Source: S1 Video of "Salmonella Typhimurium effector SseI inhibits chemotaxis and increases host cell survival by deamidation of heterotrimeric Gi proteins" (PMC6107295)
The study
SseI is a protein that Salmonella delivers into host cells through its SPI-2 type-III secretion system. The authors ask what SseI does biochemically in host cells and how it affects their signalling, survival and movement.

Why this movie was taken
It compares dendritic cells infected with bacteria that have or lack SseI. Mature mouse bone marrow-derived dendritic cells were infected (MOI 30, 30 min) with GFP-expressing wild-type Salmonella (left panel) or a strain with the sseI gene deleted (ΔsseI, right panel), then embedded in a 3D collagen gel. Medium with the chemokine CCL19 was placed over the gel to form a gradient; the wedge at the far right shows it, widest and darkest at the top. Greyscale is the transmitted-light image; green is GFP from the bacteria. White arrows mark two example infected cells in each panel. The recording covers 4 h in 151 frames (about 1.6 min apart if evenly spaced). No clock or scale bar is visible in the supplied frames.

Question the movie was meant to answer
How do infected dendritic cells move in a CCL19 gradient, and does this depend on whether the bacteria carry sseI?

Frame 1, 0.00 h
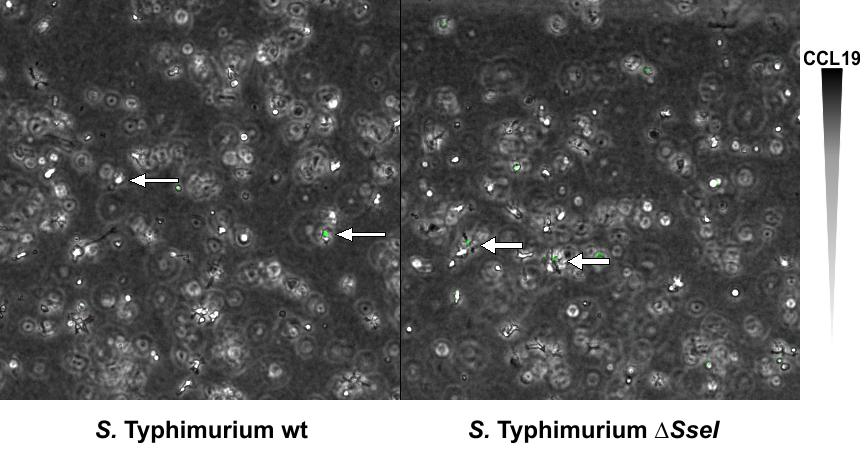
Mature dendritic cells normally carry antigen to lymph nodes by following CCL19, which they sense through CCR7, a Gi-coupled receptor. In collagen, such cells are known to crawl in an amoeboid way: actin pushes the front through the pores while myosin II squeezes the rear forward, largely without integrin grip. Gi signalling biases which side becomes the front. Intracellular Salmonella live in a vacuole and use the SPI-2 system to inject effectors, including SseI, into the cytosol; earlier work linked SseI to impaired host-cell migration. The two panels test whether its loss changes how carrier cells read the gradient.

At the start, the dendritic cells lie scattered through the depth of the gel, so many appear only as defocused rings. Some in focus are rounded, while others extend short, irregular processes, with no obvious shared orientation toward the CCL19 side. Bacterial GFP marks only a minority of cells in both panels, as small spots consistent with few bacteria per cell, and the signal at one wild-type arrow is barely detectable. Unmarked neighbours may be uninfected or carry bacteria too dim or out of focus to see. GFP reports bacteria, not SseI delivery, and one frame cannot show movement, so this is the baseline.

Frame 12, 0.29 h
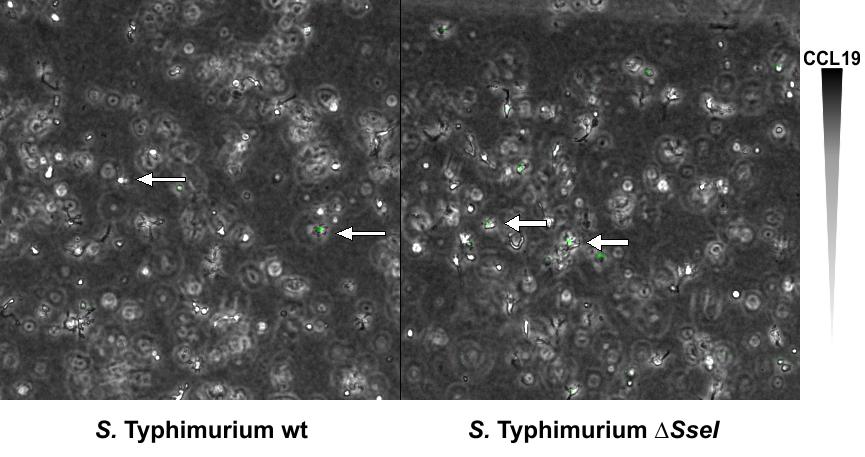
The two marked dendritic cells carrying ΔsseI bacteria have begun migrating with a component toward the CCL19 source, while the two marked wild-type carriers stay almost in place. The ΔsseI carriers advance obliquely up the gradient by roughly two or three cell-body widths, and their bacterial GFP travels with them. The left one lingers until about 0.11 h before pulling clear of its neighbours, and the right one pauses from about 0.11 to 0.19 h before moving on. Such stop-and-go progress would fit repeated protrusion and rear contraction through the pores, probably biased by CCR7.

Lacking SseI does not guarantee movement: a GFP-positive spot beside the right carrier stays put, as does another carrier nearer the chemokine, although dead cells or free bacteria could explain the former. Several unmarked cells in both panels have elongated or changed shape, so the gels permit motility. Four chosen cells cannot establish an SseI effect, and SPI-2 delivery at this early stage is unverified.

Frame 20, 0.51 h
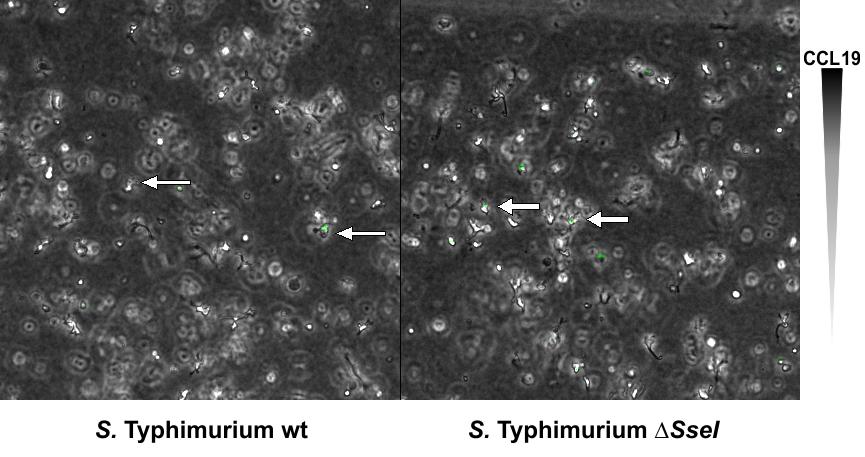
The two marked dendritic cells carrying ΔsseI bacteria keep migrating, now almost straight toward the CCL19 source, while the marked wild-type carriers still gain no ground in that direction. Both ΔsseI carriers barely advance until about 0.32 h, then move up the gradient by nearly two cell-body widths. The right one proceeds fairly steadily, whereas the left one slows around 0.40–0.43 h before resuming. Straighter paths after the earlier oblique start suggest a more stable front, probably held toward the chemokine by CCR7 signalling.

The left wild-type carrier stretches sideways by about 0.37–0.40 h and then drifts almost one cell width, mostly sideways and partly down the gradient, with an irregular outline at 0.51 h. Its actin machinery is therefore probably not shut down, so its failure to advance could reflect weak polarity or gradient sensing, or simply a delayed start. The ΔsseI carrier nearer the source still does not advance, so cell-to-cell variation remains a serious alternative to an SseI effect.

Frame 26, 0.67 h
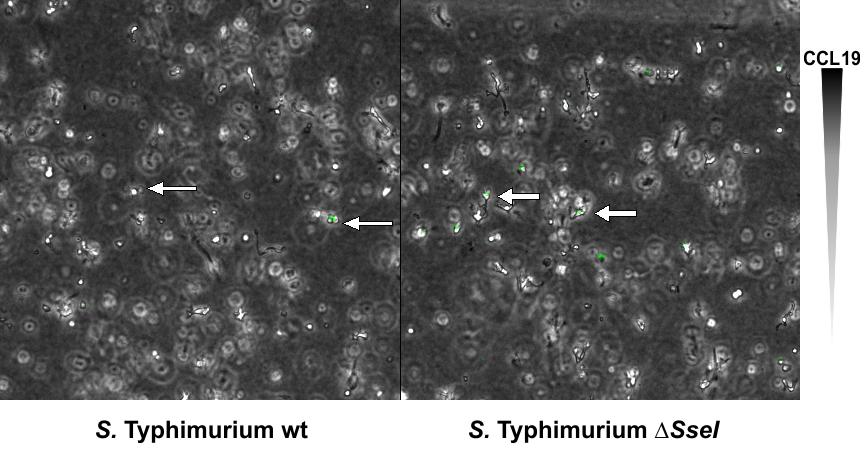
One wild-type carrier has now begun moving up the CCL19 gradient, so bacteria that have sseI do not lock every host dendritic cell in place. The right wild-type carrier sets off at about 0.53 h, moving sideways and toward the source and gaining roughly one cell-body width, about as much as either marked ΔsseI carrier in this interval. CCR7 guidance and actomyosin force are probably still usable in it; SseI may not yet have been delivered in effective amounts, or may mainly lower the chance or persistence of movement. The left wild-type carrier instead drifts slightly away from the chemokine.

The ΔsseI carriers keep advancing, the left one mostly after 0.59 h and the right one slowly and obliquely, and an unmarked ΔsseI carrier at the left of that panel also climbs with its GFP, while two others remain stationary. Up to now the moving unmarked cells have also made little net progress in the wild-type gel, whereas those in the ΔsseI gel climb. The early contrast could therefore come from the gradient arriving later in one gel, independently of SseI.

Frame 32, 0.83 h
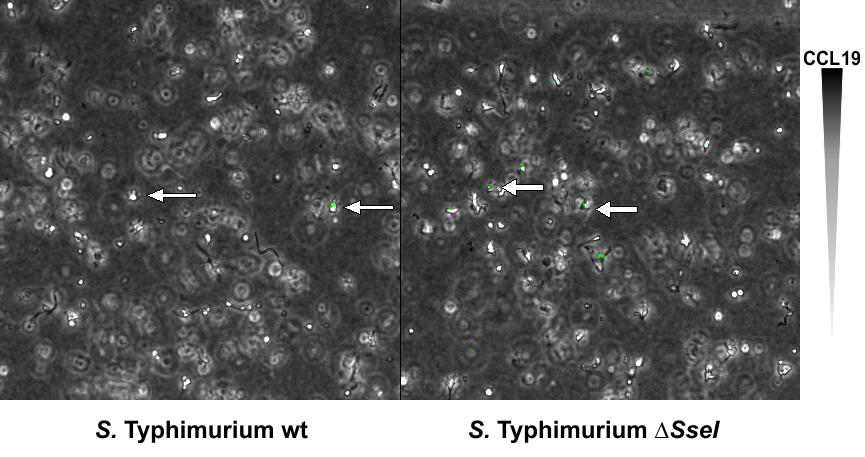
The wild-type carrier that began moving in the last interval is now the fastest of the four marked dendritic cells. It stays nearly still until about 0.72 h, then climbs roughly one cell-body width toward the CCL19 source by 0.80 h, carrying its bacterial GFP. A second advance shows that it can repeat the protrusion and contraction cycle with its front held toward the chemokine, so at this stage sseI-bearing bacteria have not abolished polarity or force in this host. The left wild-type carrier again slips slightly away.

Both marked ΔsseI carriers have slowed, each gaining less than a cell width in small, scattered steps. They remain among crowded cells, so local obstacles or tight pores may be holding them back. Nearer the source, an unmarked ΔsseI-panel cell with weak GFP climbs steadily about two widths, while two carriers stay fixed. Variation within each panel therefore currently rivals any difference attributable to SseI.

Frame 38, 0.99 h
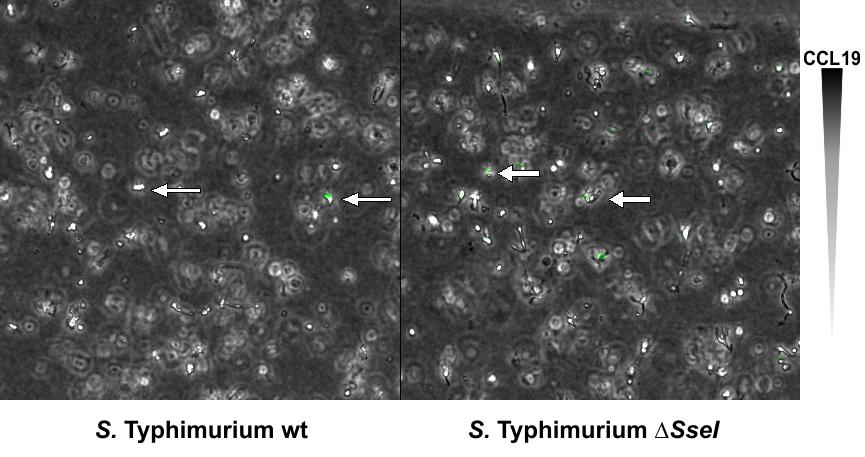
All four marked dendritic cells now gain ground toward the CCL19 source, including the left wild-type carrier, which until now had drifted away. It starts up the gradient after about 0.85 h, moving roughly one cell width obliquely, and ends more elongated. Its cytoskeleton can therefore still polarise, which favours a late start over a fixed block, although one short advance does not show lasting guidance. The right wild-type carrier advances little until about 0.93 h, then climbs a similar distance.

The left ΔsseI carrier moves furthest of the marked cells, about one and a half widths, with its largest step after 0.96 h. The right one instead extends an irregular process sideways and toward the source from about 0.88 h, while its bacteria advance only slightly; probably its leading part is exploring pores before the rear and its cargo follow. The unmarked ΔsseI-panel cell nearest the source, with weak GFP, climbs two more widths, whereas other carriers stay fixed. Any SseI effect would lie in speed or persistence.

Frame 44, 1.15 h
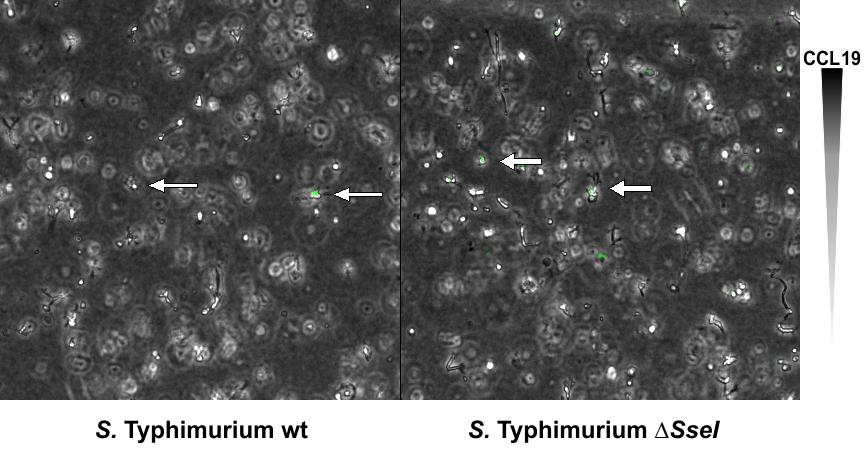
The right ΔsseI carrier seems to reset its front. The sideways process it had extended by 0.99 h withdraws by about 1.04 h, leaving a compact cell, and from about 1.09 h new thin processes project toward the CCL19 source. Its bacteria follow only about half a cell width. Probably the first protrusion met tight pores or lost out to protrusions on the side where CCR7 signalling was stronger. The left ΔsseI carrier climbs about one width in small, steady steps, the most persistent advance of the four.

The wild-type carriers also move but gain almost nothing: the right one travels about one width almost entirely sideways, mainly after 1.07 h, and the left one drifts about half a width sideways. Their motor machinery therefore still works, and their movement is poorly directed in this interval. That could reflect SseI, but detours around collagen would look the same, and two ΔsseI-panel carriers still stay fixed.

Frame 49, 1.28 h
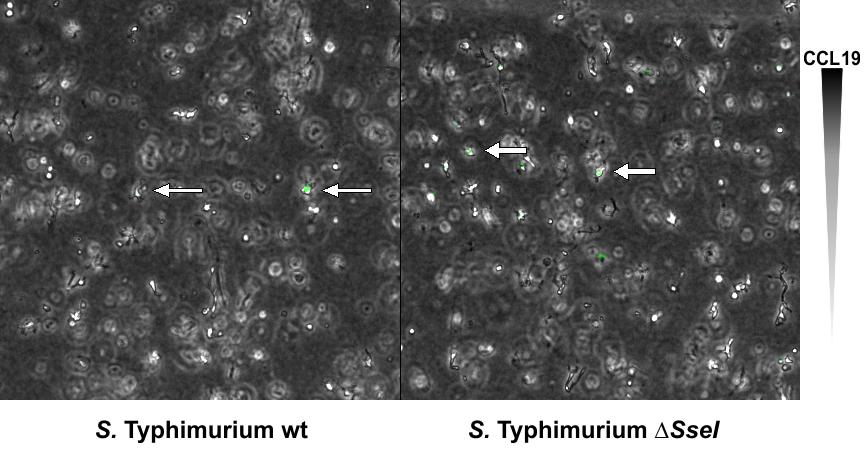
The right ΔsseI carrier now presents a single front to the CCL19 source. At 1.15–1.17 h it is still irregular with several processes, but by 1.20 h it is a narrow cell with a tail trailing down the gradient. It then climbs about one and a half widths with its bacteria, and the tail shortens by 1.28 h as the rear is drawn in. Probably one CCR7-biased protrusion outcompeted the others while myosin II contracted the rear, in keeping with the reset seen earlier.

The left ΔsseI carrier also advances, but travels further sideways than toward the source, so oblique travel by itself is not a sign of SseI. Of the wild-type carriers, the right one moves under a width, mostly sideways with a small gain, while the left one holds still until about 1.23 h, then slips away from the source. Net progress now favours the marked ΔsseI pair, although other ΔsseI carriers remain fixed.

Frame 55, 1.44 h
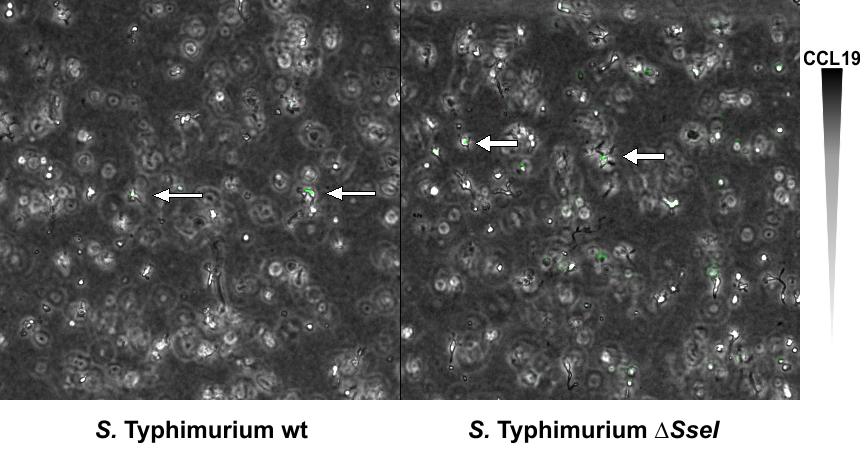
The two marked ΔsseI carriers keep converting movement into progress up the CCL19 gradient, whereas the wild-type carriers move without lasting gain. The right ΔsseI carrier barely advances until about 1.33 h, then climbs fairly steadily by roughly one and a half widths with its bacteria. By 1.44 h it again bears several processes, so its single front was temporary. Probably its competing protrusions are repeatedly re-sorted by CCR7 signalling. The left ΔsseI carrier also waits until after 1.33 h, then climbs under one width, now more directly than before.

The right wild-type carrier edges toward the source by about 1.33 h but loses that gain by 1.41 h, while the left slips away early and then holds. Such reversal suggests an unstable front more than absent force. SseI could contribute, but local pores could too, and several ΔsseI carriers remain fixed.

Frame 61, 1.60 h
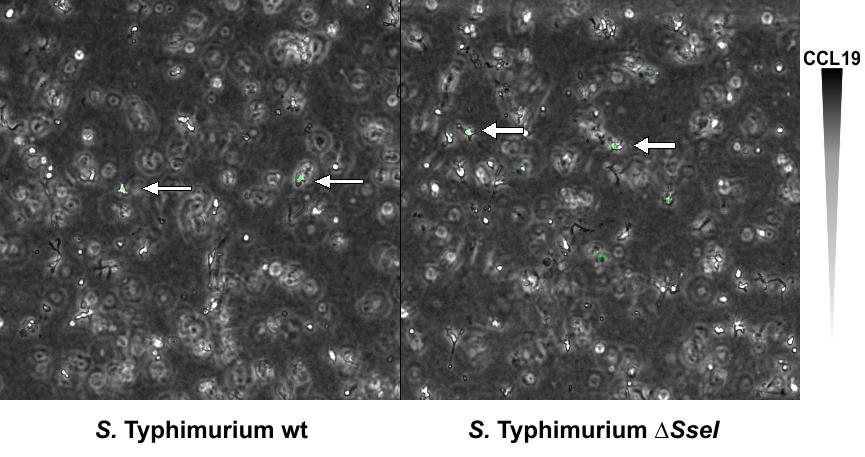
Both marked wild-type carriers now make a clearer advance up the CCL19 gradient, so all four marked dendritic cells progress by roughly half to just over one cell width. The right wild-type carrier shifts obliquely by 1.49 h, then climbs until about 1.57 h. The left climbs first, until about 1.55 h, then turns sideways and gives a little back. Their fronts can still reorient, probably through CCR7, which fits intermittent steering better than a permanent block by SseI.

The left ΔsseI carrier climbs mainly before 1.49 h, then slows. The right one moves obliquely throughout, about one width toward the source and as much sideways; its spread processes give way to a compact cell by 1.60 h, probably as side protrusions are withdrawn. Lower in that gel, a cell that creeps about half a width upward shows bacterial GFP from 1.49 h, most likely through a focus change, so some apparently unmarked cells are probably carriers.

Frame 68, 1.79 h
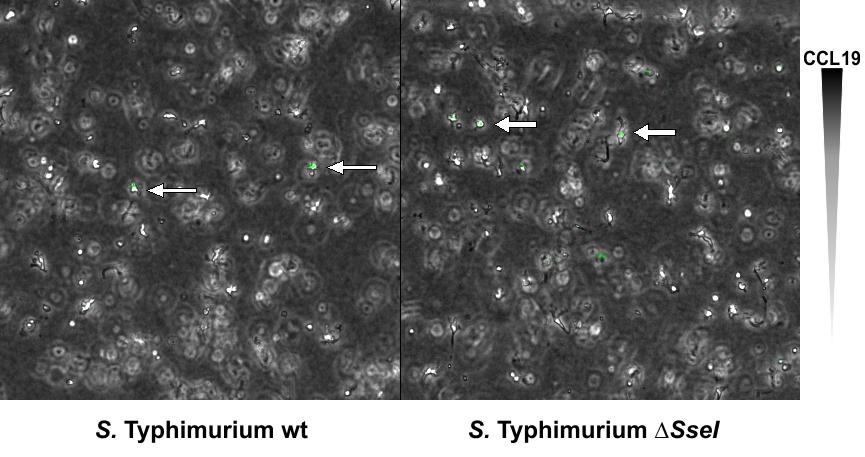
The right ΔsseI carrier now shows the order expected of protrusion-led crawling. A thin process extends toward the CCL19 source by about 1.71 h, and the bacteria-bearing body follows mainly after 1.73 h, climbing about one cell width as the cell elongates. Probably CCR7-biased actin growth found a passable pore before rear contraction moved the cargo. The left ΔsseI carrier holds until 1.65 h, travels obliquely until about 1.73 h, then slows. Its unmarked GFP-positive neighbour climbs more directly, by nearly two widths, mostly before 1.71 h.

The right wild-type carrier matches them, shifting sideways before climbing about one width in all, with a late step after 1.76 h. The left one moves almost purely sideways after 1.65 h, so it has motility without net guidance here. Two ΔsseI carriers stay fixed. The slow carrier lower in that gel creeps upward but loses visible GFP by 1.71 h, more likely through focus than bacterial killing. Host variability still limits any SseI inference.

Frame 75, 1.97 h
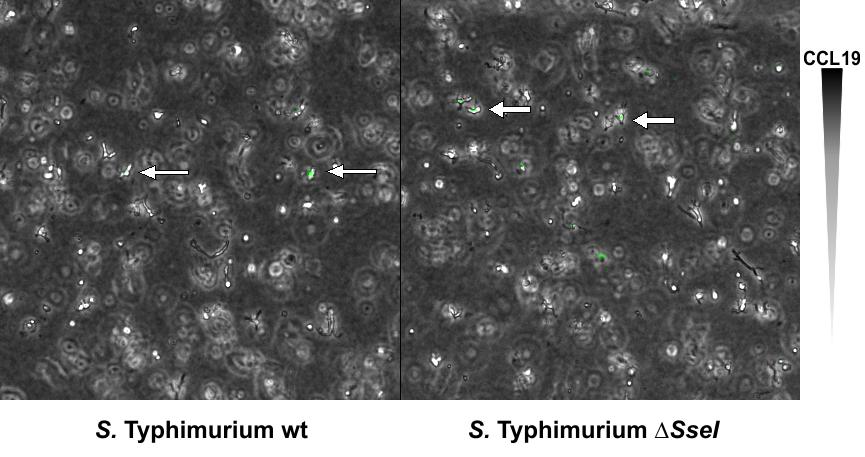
The left wild-type carrier shows its most directed run so far, so its front can still be steered by CCL19. It climbs fairly steadily with only slight sideways drift, gaining roughly one and a half cell widths. That matches the marked ΔsseI carriers and argues against a lasting steering block in this cell. The right wild-type carrier barely gains ground, then slips back after about 1.92 h while elongating, so shape polarity alone does not give guidance. Since about 1.3 h, moving unmarked cells in the wild-type gel have climbed nearly as fast as those in the ΔsseI gel, so a usable gradient is now present there too.

The left ΔsseI carrier climbs over one width, mostly between 1.87 and 1.95 h. Its GFP-positive neighbour climbs similarly and the two converge, probably using adjacent pores. The right ΔsseI carrier gains about one width by 1.87 h, pauses as an unmarked cell arrives beside it, then steps up again by 1.97 h; overlap makes its spread outline then uncertain. Three other ΔsseI carriers remain fixed.

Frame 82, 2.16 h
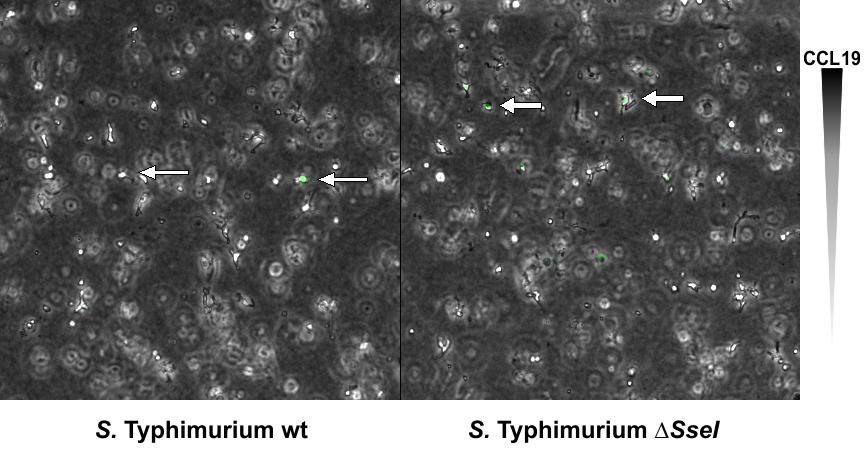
The right ΔsseI carrier goes through another cycle of exploring and committing, and is the only marked dendritic cell to gain clear ground toward CCL19. It climbs until about 2.03 h, stalls with several processes radiating by 2.08 h, then becomes more compact and climbs again after 2.13 h, gaining roughly one and a half widths with its bacteria. Probably competing actin protrusions sampled pores until the CCR7-favoured side won. Because it leaves the place where the unmarked cell joined it, any crowding was not a lasting block.

The left ΔsseI carrier moves about one width almost purely sideways, while its GFP-positive neighbour climbs about one width; their convergence was therefore brief. The right wild-type carrier slips slightly down the gradient, then moves sideways late, and the left one stretches out sideways around 2.08–2.13 h without gaining ground. Poorly directed movement thus occurs with and without sseI. The slow carrier lower in the ΔsseI gel shows GFP again from 2.13 h after creeping about half a width upward, probably through focus rather than new infection.

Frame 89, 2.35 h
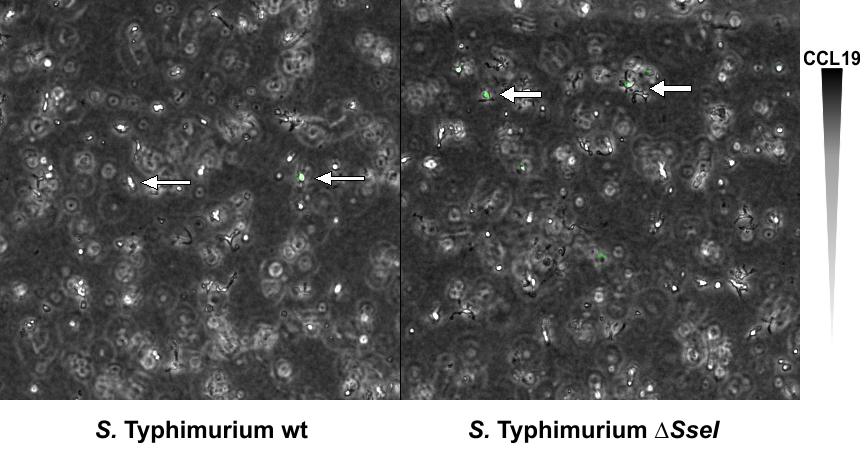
The marked dendritic cells carrying ΔsseI bacteria both gain ground toward CCL19, while neither marked wild-type carrier does. The right ΔsseI carrier climbs about one and a half widths with its bacteria, mostly before 2.29 h, then stalls beside another GFP-positive cell. Meanwhile an irregular process shows on its side and rear from about 2.24 h. Probably the rear is still releasing from a pore, or a side protrusion is competing with the CCR7-favoured front, though an adjoining cell could look the same. The left ΔsseI carrier holds until about 2.21 h, then climbs about one width; its GFP-positive neighbour climbs further.

The left wild-type carrier elongates while slipping nearly one width down the gradient, giving up part of its earlier run. It can polarise and move, but holds direction poorly, which fits an SseI effect on steering or chance detours. The right one makes a brief sideways excursion around 2.27 h and comes most of the way back. Two ΔsseI carriers remain fixed, and the cell whose GFP appeared at 2.13 h loses it after 2.24 h while elongating, again probably through focus.

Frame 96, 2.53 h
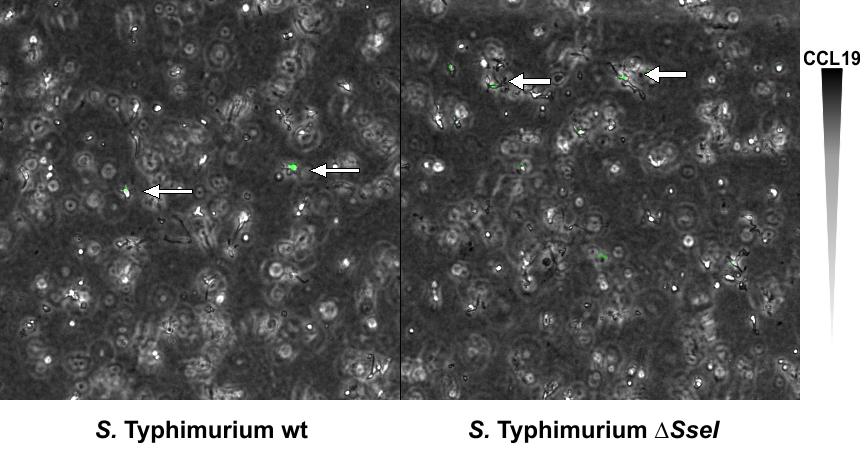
The right wild-type carrier ends its hold with a fresh advance, while the left one continues to lose ground. The right carrier is still until about 2.45 h, then climbs obliquely by roughly one cell width with its bacteria. The left slips nearly one width down the gradient, mainly in the first half. Its repeated retreat looks like poor persistence more than paralysis, but the two hosts' opposite behaviour limits attribution to SseI.

The left ΔsseI carrier climbs about one width, rounded at first, then spreads by about 2.45 h and turns sideways, so its steering falters too, as does that of its GFP-positive neighbour, which also moves mostly sideways. The right one extends a thin process obliquely toward the source around 2.48 h; its bacteria-bearing body follows mainly afterward as the cell stretches, leaving a trailing rear. Probably a CCR7-biased protrusion pulled ahead before rear contraction caught up. Two other ΔsseI carriers remain fixed. Farther down the gel, an unmarked cell shows GFP by 2.53 h after climbing, probably through focus.

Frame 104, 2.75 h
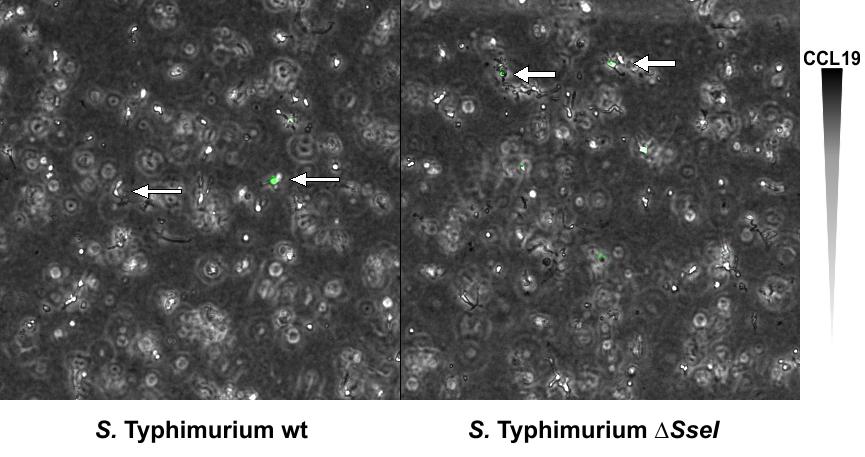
The two marked ΔsseI carriers again progress up the CCL19 gradient, whereas the right wild-type carrier moves actively the wrong way. It drifts sideways until about 2.67 h, then slips roughly one cell width down the gradient by 2.75 h, giving up its recent gain. From 2.59 to 2.69 h its cell body is stretched obliquely down the gradient with the bacteria trailing at the source-side end; by 2.72 h they have caught up in a more compact cell lying past a stationary particle. Probably a misdirected front led and the rear followed, so force is clearly available but the front is not held toward CCR7 input. Since about 2 h, moving unmarked cells in the same gel have climbed at roughly four cell widths per hour, which makes a failed gradient an unlikely cause; SseI or a detour through pores remains possible.

The left wild-type carrier shifts sideways until about 2.64 h, then holds, its GFP no longer visible, probably through focus. The left ΔsseI carrier climbs about one width, mainly after 2.64 h, and the right one climbs similarly but obliquely from about 2.59 h. Two ΔsseI carriers remain fixed.

